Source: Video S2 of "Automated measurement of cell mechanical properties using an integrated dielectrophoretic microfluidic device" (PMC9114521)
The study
The authors build a microfluidic chip with transparent indium tin oxide electrodes, and software that controls pumps and an AC signal generator from live images, to measure how suspended human cells deform in a non-uniform electric field.

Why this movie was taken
It shows the automated chip running with cells. Transmitted-light microscopy, 20x objective, no fluorescent marker; the movie opens with a title card. A main channel containing deflectors lies between two bypass channels; narrow capture ports (6 µm at the narrow end, 100 µm apart) connect them. Available controls are inflow from the cell inlet (3 µL/h), an AC field (10 V peak-to-peak, 12 MHz) and reverse flow from the buffer inlet (150 µL/min). A YOLOv5 detector measures cell length in pixels and may draw boxes and numbers. The cells are HUVECs or MCF-10A; which, and whether drug-treated, is not stated. Camera 50 frames per second; footage is labelled as speed x2 where seen; no clock or scale bar seen in the frames checked.

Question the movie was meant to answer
How do the position, number and shape of cells near the ports change as flow and field are switched?

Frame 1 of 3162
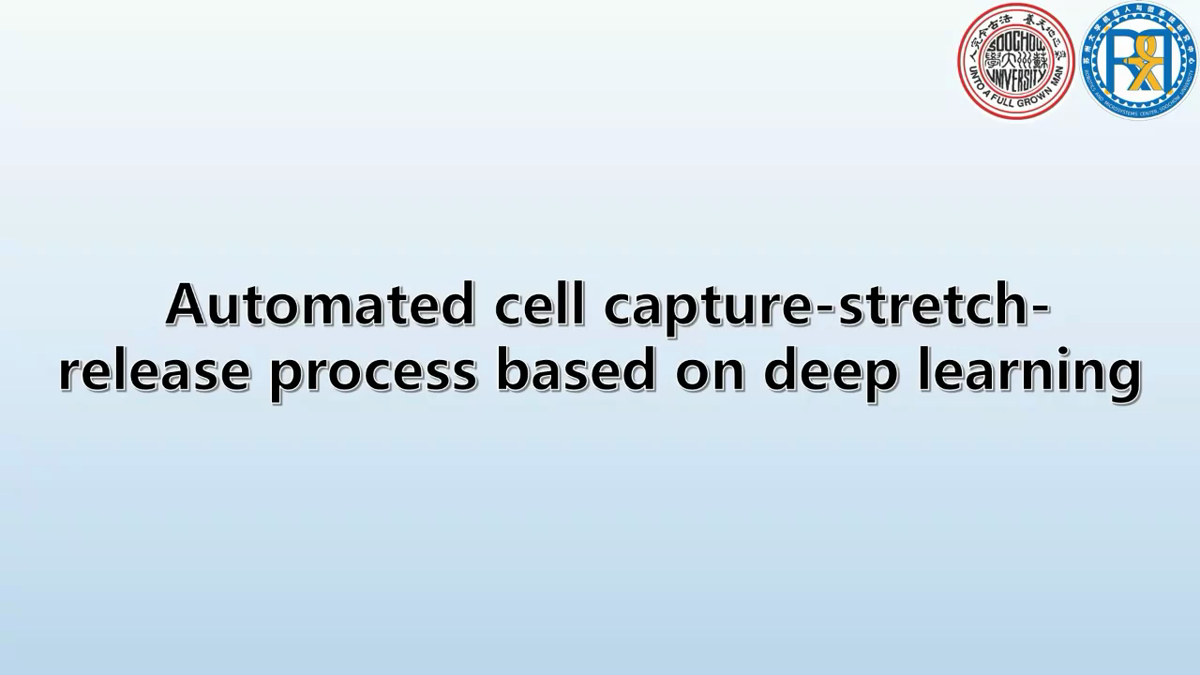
The system is a population of human cells, either endothelial (HUVEC) or mammary epithelial (MCF-10A), lifted off their substrate and carried in suspension. Without adhesions to spread on, such cells usually round up, and their shape is set mainly by tension in the actomyosin cortex under the membrane, with the cytoplasm and nucleus adding resistance. Slow inflow should carry them along the main channel, where deflectors steer them toward ports whose 6 µm ends are narrower than a typical suspended cell; a cell that lodges there would partly block the port and divert flow to others.

At 12 MHz the membrane, a thin capacitor, no longer screens the interior well, so the field polarises the cytoplasm. If the cytoplasm is more polarisable than the buffer, the cell is drawn toward the strongest field, probably at the port, and electrical stress elongates it. The elongation and its time course would report the stiffness and viscosity of the whole cell, and fast reverse flow should then clear the port.

No cell is in view yet: the title card only names the planned sequence, capture, stretch and release. The cells' starting shape, number and port occupancy, and so any response, remain unknown.

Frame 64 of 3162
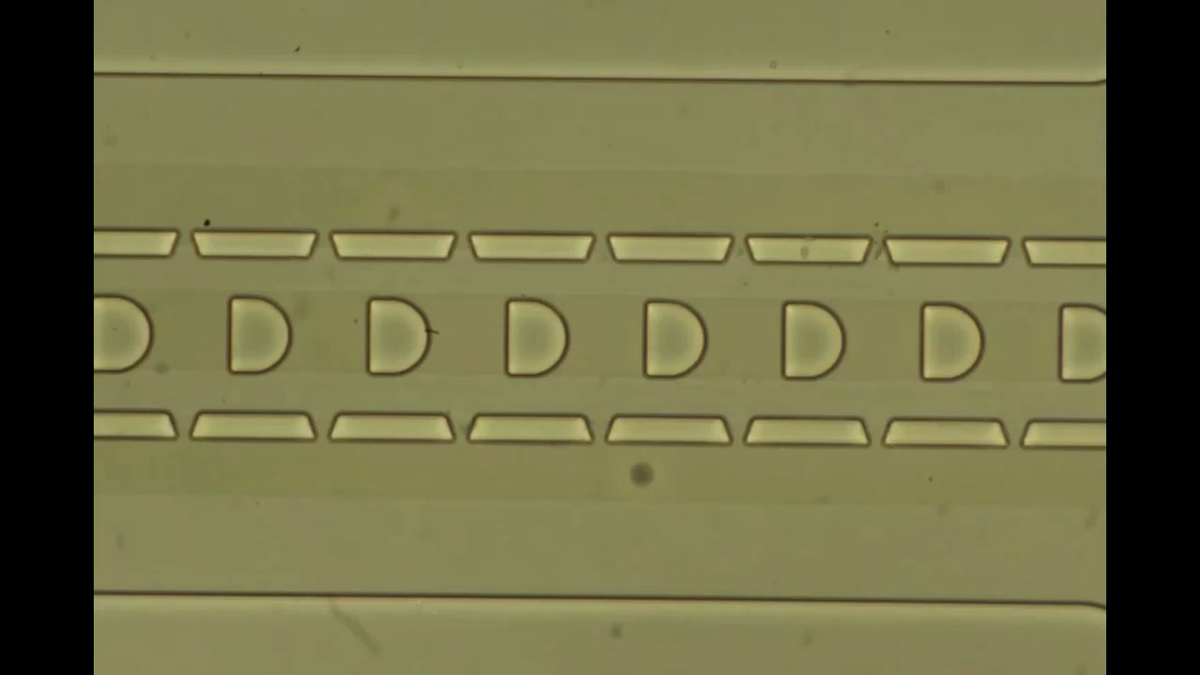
The chip is still without trapped cells, so this is the unloaded state before any mechanical test. No rounded cell sits in any port along either side of the main channel, and no detector box is drawn. The small dark specks near a few ports look too small or irregular to be intact cells. One blurred round body in a bypass channel is roughly cell-sized (about 17 µm, judged from the 100 µm port spacing), but it could be out-of-focus debris; only movement would show whether it is in suspension.

Each port tapers from the main channel toward the bypass, so an arriving cell should wedge in the funnel, held by pressure against its cortex. The faint darker bands flanking the ports are probably the transparent electrodes. If so, field lines would cross the port and pull a trapped cell along its axis. Flow and field states cannot be read from this single view.

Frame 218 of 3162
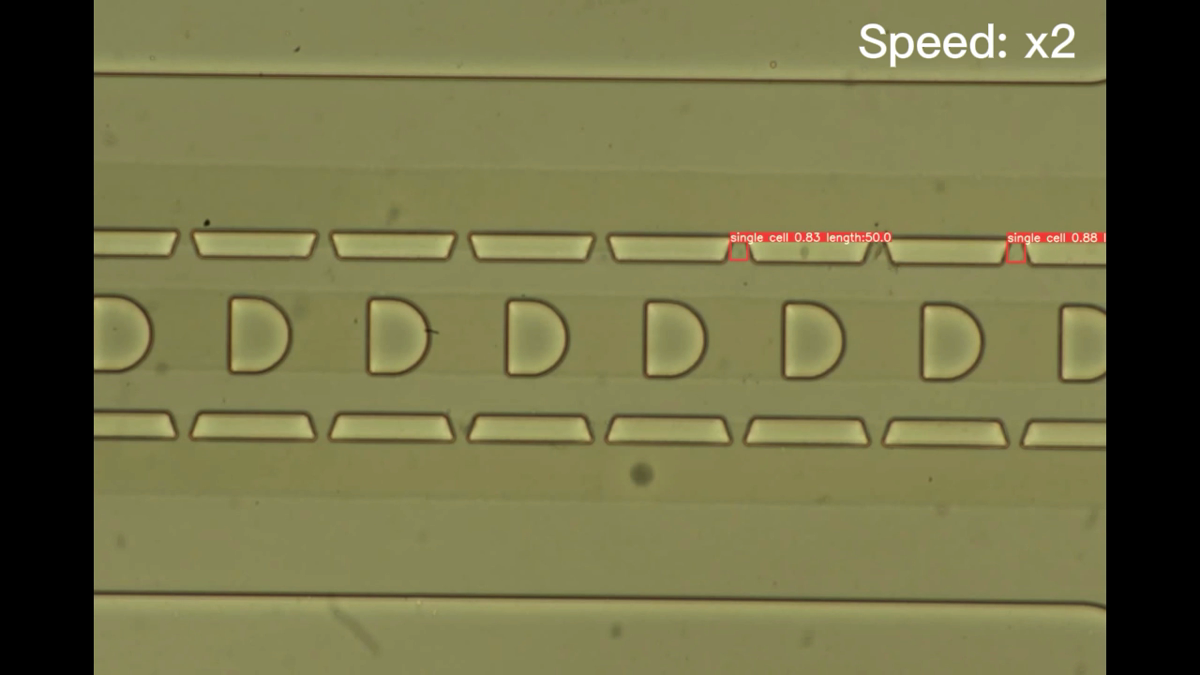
Inflow has now loaded two cells into the chip, each lodged in a port on the same side of the main channel. The first was already seated soon after the capture caption appeared and has stayed there. The second then arrived two ports away, leaving the debris-flanked port between them without a detected cell. Fluid leaking through the ports into the bypass probably drags cells in. Each box spans roughly 14 µm, judged from port spacing, well above the 6 µm outlet, so cortical tension and the bulk of the cell probably keep the gentle pressure from squeezing it through. The steadily held first cell fits this.

The detector calls both single cells, and the readable length, 50 pixels for the second, is probably a pre-stretch baseline that already includes some funnel confinement. Two captures are too few to show that filled ports divert flow. The blurred round body in the opposite bypass has not moved, so it is probably stuck material rather than a suspended cell.

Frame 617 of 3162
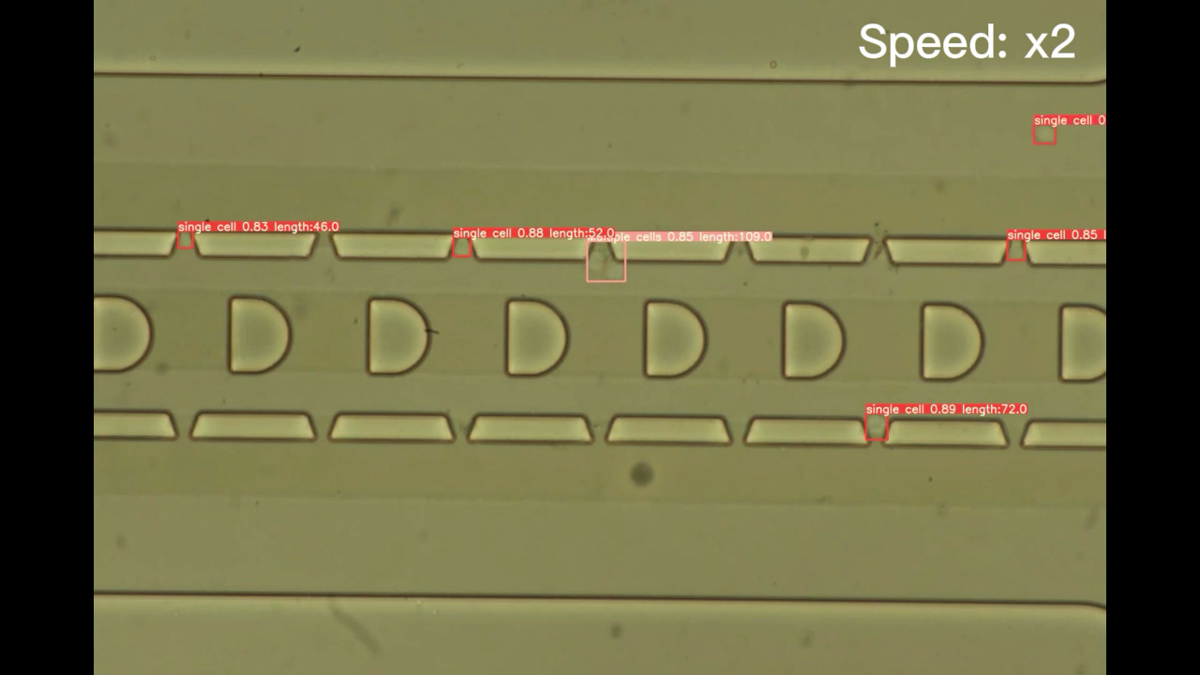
Inflow keeps loading both sides of the main channel, but capture proves reversible: cells are pressed through their ports again and again. The cell captured second holds near 50, creeps to 56 while shifting toward the outlet, and is then gone. A second cell takes the same port, reads 55–60, and is caught part-way through the outlet, its front already in the bypass. Gradual movement before loss suggests a cortex and cytoplasm creeping under pressure until the cell passes the 6 µm opening, so my earlier view that gentle pressure would not squeeze cells through was too strong.

Opposite, the port at the inlet end loses three cells in turn, each narrowing at its front before it disappears. A cell detected in the bypass at the end is probably the latest escapee, though another was already drifting there. The first captured cell stays seated, so retention differs between cells, perhaps through size or stiffness.

One newly filled port gains more cells and becomes "multiple cells", so a plugged port can still collect neighbours, by residual leak or cell-cell sticking. Its length of about 109 reflects the cluster, not stretch. No field label is visible, so pressure alone could explain these shape changes.

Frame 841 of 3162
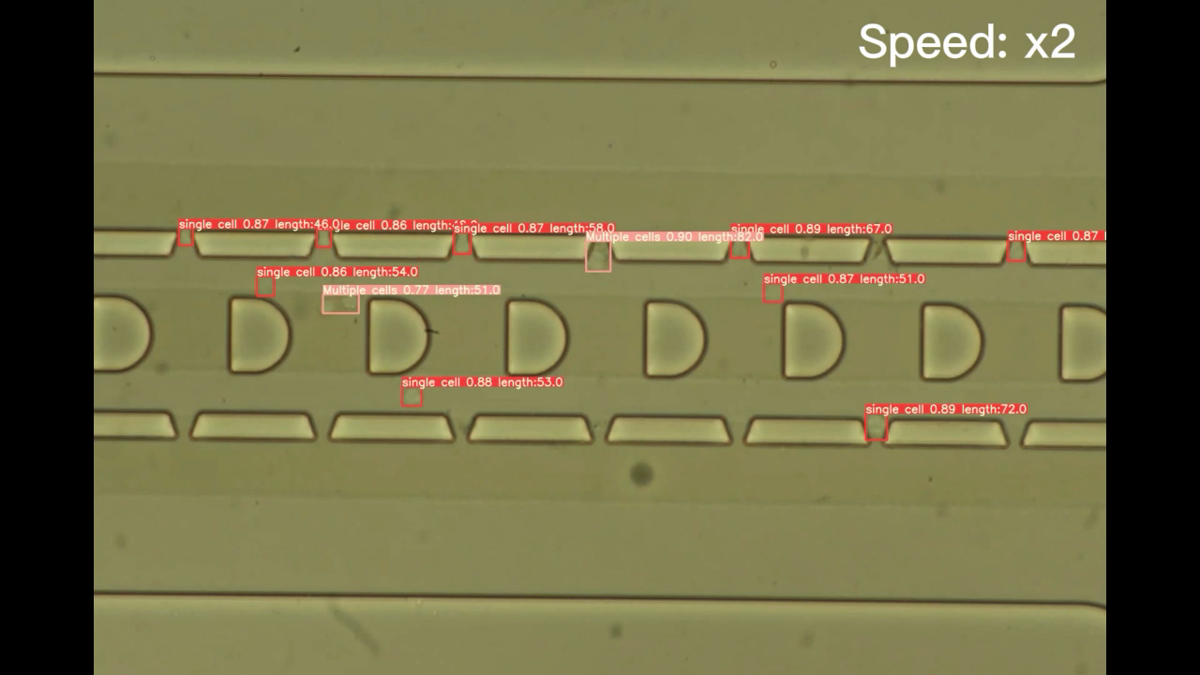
Inflow keeps loading the ports, and seated cells behave differently under what is probably the same modest pressure. The port that lost its cells earlier briefly holds one at 51, which moments later lies just outside it in the bypass: a rapid passage through the outlet. That port is then refilled at about 63 and reads 67, while another port captures a shorter cell. Six of seven visible ports on that side are occupied, against one opposite, so leak flow, cell supply or retention is probably uneven.

One seated cell lengthens from 52 to 58, mostly in the second half, consistent with slow creep of its cortex and cytoplasm into the funnel. Others stay near 46 and 70–72 with only detector flicker, so size, stiffness or seating probably differ.

The multicell port stays near 109, then falls late to 82. Just before, loose cells trail from its mouth, and a group then appears downstream, so outer cells probably detached rather than a cell recoiling. Several cells are now loose in the main channel, and one rests against a deflector without moving, perhaps lightly stuck. No field label appears, so stretch cannot be attributed to the field.

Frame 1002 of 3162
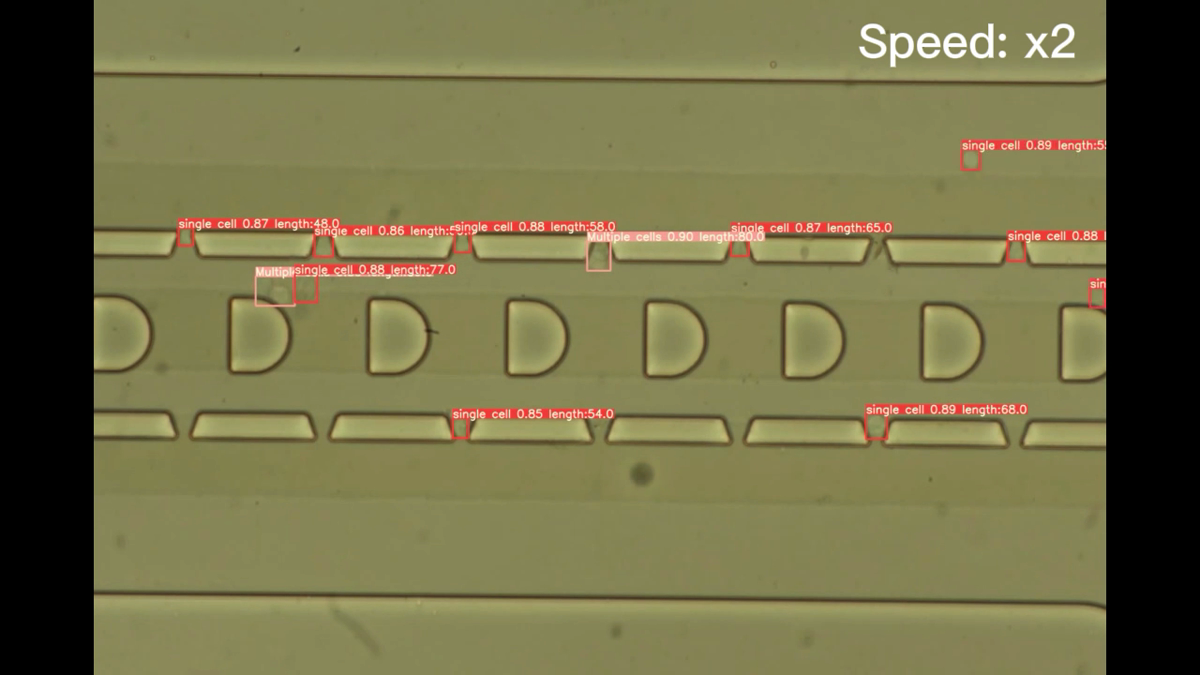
The trapped cells have mostly reached a standoff with the loading pressure while inflow keeps delivering new ones. The cell that had crept to 58 now stays at 57–59, as expected if cortical tension and funnel confinement balance the pressure. Most other seated cells show only a few pixels of flicker, so there is no field-driven stretch to report.

One loose cell is drawn into an empty port on the sparser side and holds near 54 after seating, making two there. Across the channel, a newcomer seats behind the short cell in a narrow end; for a moment both are visible, then only the larger newcomer remains near the mouth, reading 58 and then slightly more. The first cell was almost certainly pushed through: a bypass cell appears at the same time, a short way along the bypass flow. An arriving cell can therefore help displace the one ahead of it, by blocking the leak and raising the pressure or by direct contact. Later bypass cells could be escapees or come from ports farther along the main channel.

The cell resting on a deflector is now part of a stationary group, near 79–84, with another cell alongside at the end. This supports cell–surface or cell–cell sticking, which can waste cells before they reach ports.

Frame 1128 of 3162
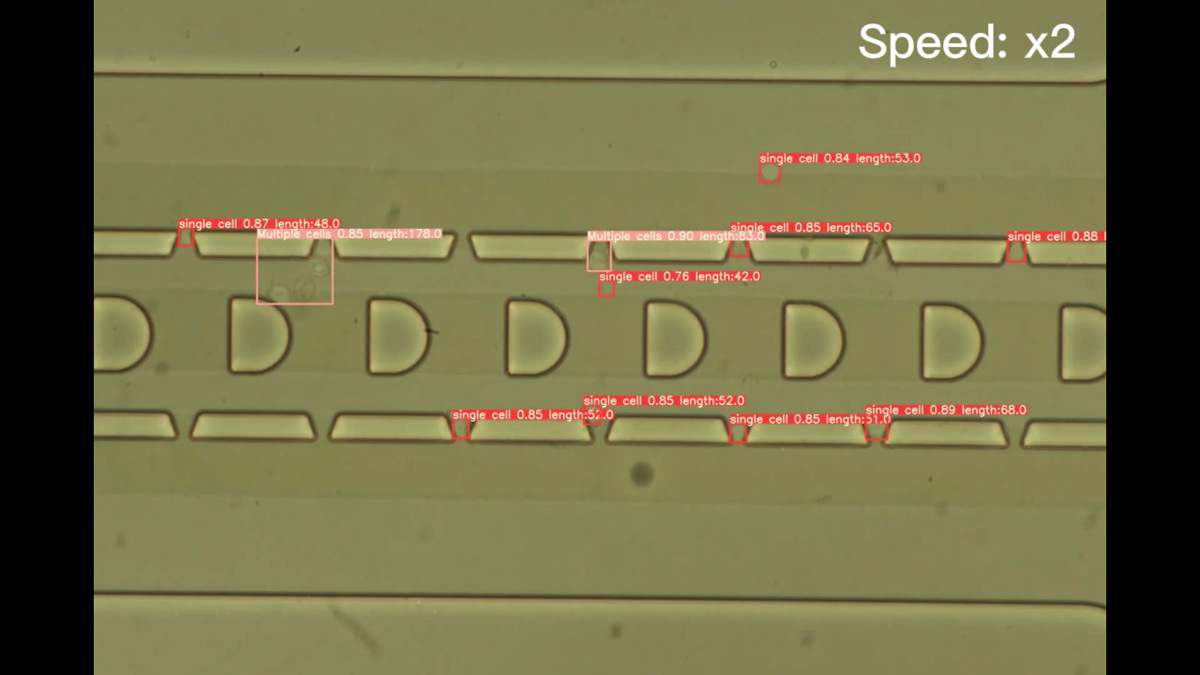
Inflow pressure finally overcomes one trapped cell, so the standoff I described earlier was only temporary. The cell that had crept to 57–59 rises to 61–64, then takes an hourglass shape, pinched in the 6 µm outlet with a lobe bulging into the bypass, and by the end its port is empty. Slow creep followed by rapid loss suggests its cortex and cytoplasm yielded until its widest part cleared the opening. A bypass cell then appears about 200 µm along the bypass flow, the distance expected for this escapee.

The sparser side gains cells: one rests off-centre at a port lip and stays at 51–52, while a loose cell nearby is probably the one that then seats in the next port, at 51–53. Most older captives barely change, so there is still no collective stretch to suggest a field.

The deflector group and the cell in the nearest port are now boxed together at 178, with another rounded cell between them. That is crowding, probably aided by stickiness, rather than deformation.

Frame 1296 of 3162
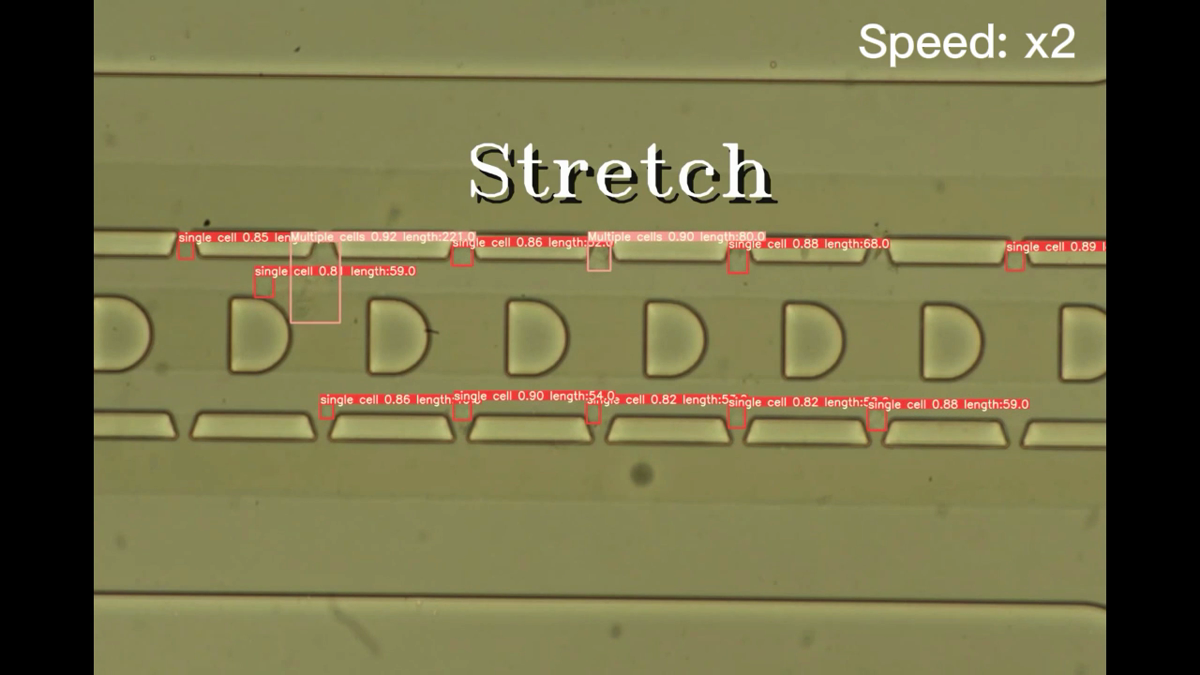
Until the stretch caption, inflow still drives the cells, and then the seated cells' mechanical balance changes. The port emptied earlier takes in a cell at 46, then a second, and the pair reads 89 to 98 before a single cell remains nearer the mouth. Pressure probably forced the inner cell through; a cell detected in the bypass fits this but is not proof.

The caption alone changes little. Within about ten frames, however, single cells on both sides shift away from the narrow ends toward the main channel, and a cell appears at the mouth of a previously empty port. They do not let go together: some jump at once, others up to about 20 frames later, so each probably has its own wall friction or wedging to overcome, and one splice cannot explain the move. One cell shortens from 69 to 59, probably regaining a rounder shape as confinement eases and its cortex pulls back. Most readable lengths barely change, so this is not yet field-driven elongation. Loose cells have also stopped crossing the main channel. A drop or reversal of pressure best explains the outward shift, although field forces could contribute.

The sticky cluster rearranges and reads 221, with a separate cell beside it, while the plugged multicell port stays put.

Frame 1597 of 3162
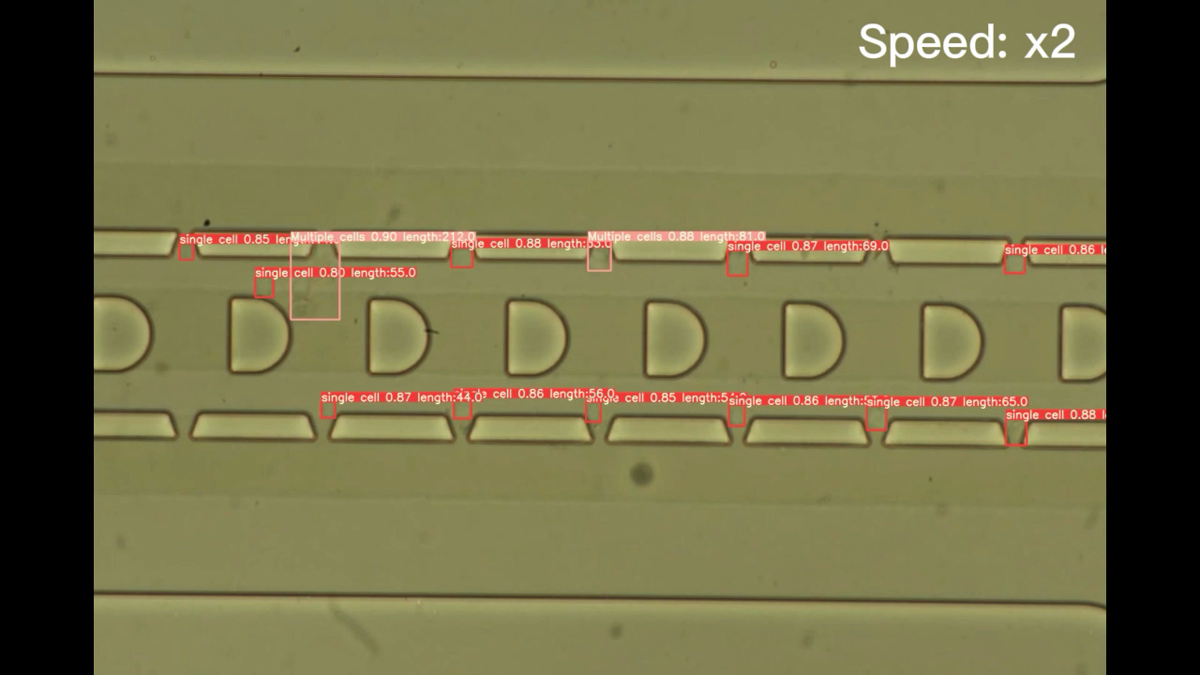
Under the stretch step, the trapped cells hold their new seats, and one lengthens in a way that could be a field response. This sparser-side cell goes from 59 to 62, then, with flicker, to 63–65, about 10% in all. An early rise followed by slow drift is what a viscoelastic cortex and cytoplasm would give under steady electrical stress, but residual pressure could produce the same creep. Its neighbour with a readable label moves only from 54 to 56. Across the channel, one cell fluctuates between 68 and 74 and ends at 69, so there is no uniform elongation; stiffness, size or local field may differ.

No loose cell crosses the main channel throughout this hold, whereas they passed often during loading, so inflow has probably been stopped or greatly slowed while the field acts. Even so, one cell seats in a narrow end partway through and stays. Something still pulls or pushes cells inward, either leak flow or dielectrophoresis, so a lasting reversal of pressure is unlikely. The untrapped cell by the deflector does not lengthen (59 to 55), and the cluster stays stuck at 212.

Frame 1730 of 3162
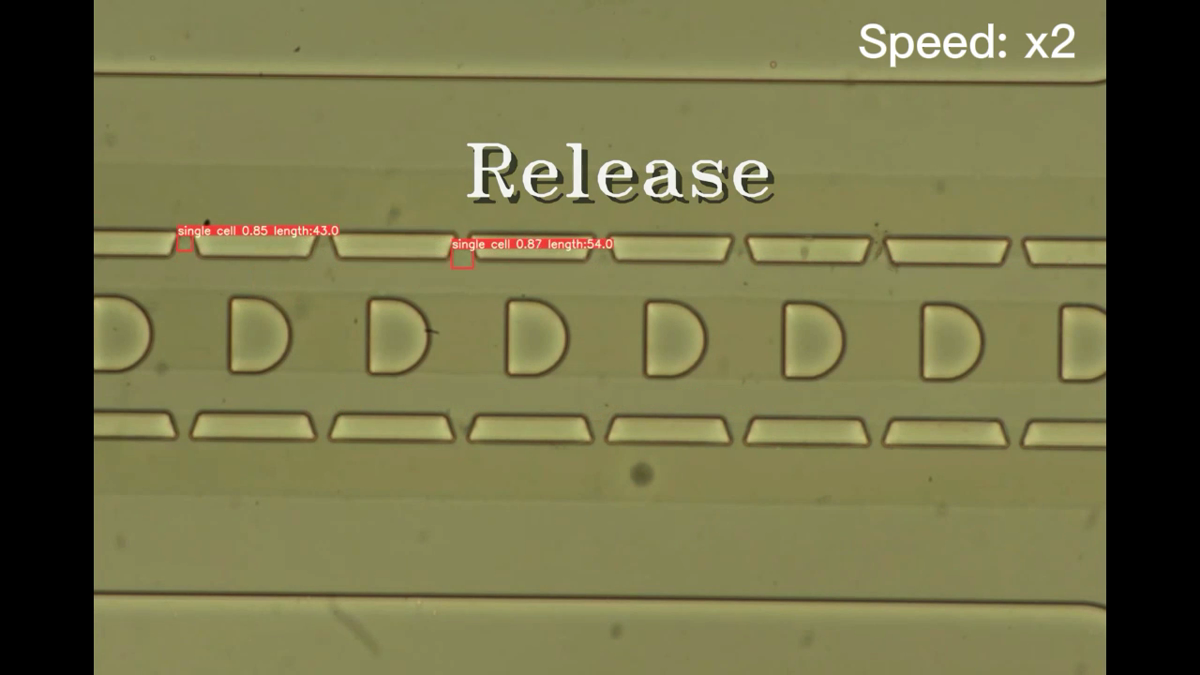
The cells go through two changes: first the stretched state ends, then release flow flushes them out. Before the release caption, seated cells slip back toward the narrow ends and several shorten (69 to 56–57; 56 to about 50; 54 to 49, then 46). Elastic recoil of cortex and cytoplasm after the field goes off would fit, but deeper confinement or a partly hidden end could also shorten the reading. The cell that had lengthened to 65 does not recoil: it reads 64–67 after sliding back, so its earlier rise is weak evidence for elastic stretch. The return weakens my pressure-only explanation of the outward shift; dielectrophoresis may have held cells near the mouths. A loose cell reappears in the main channel, and one single-cell port becomes "multiple cells", so inward flow has probably resumed.

Under the release caption, cells then move outward on both sides and the plugged multicell port empties. Captives are swept back toward the inlet they came from, and ports nearest it tend to clear first. The sticky cluster shrinks to 168 and is gone by the end, so its adhesion was weak enough for strong shear to break. Two cells remain: one at a port mouth at 54, and a small one at 43 that moved out to its mouth and then slipped back.

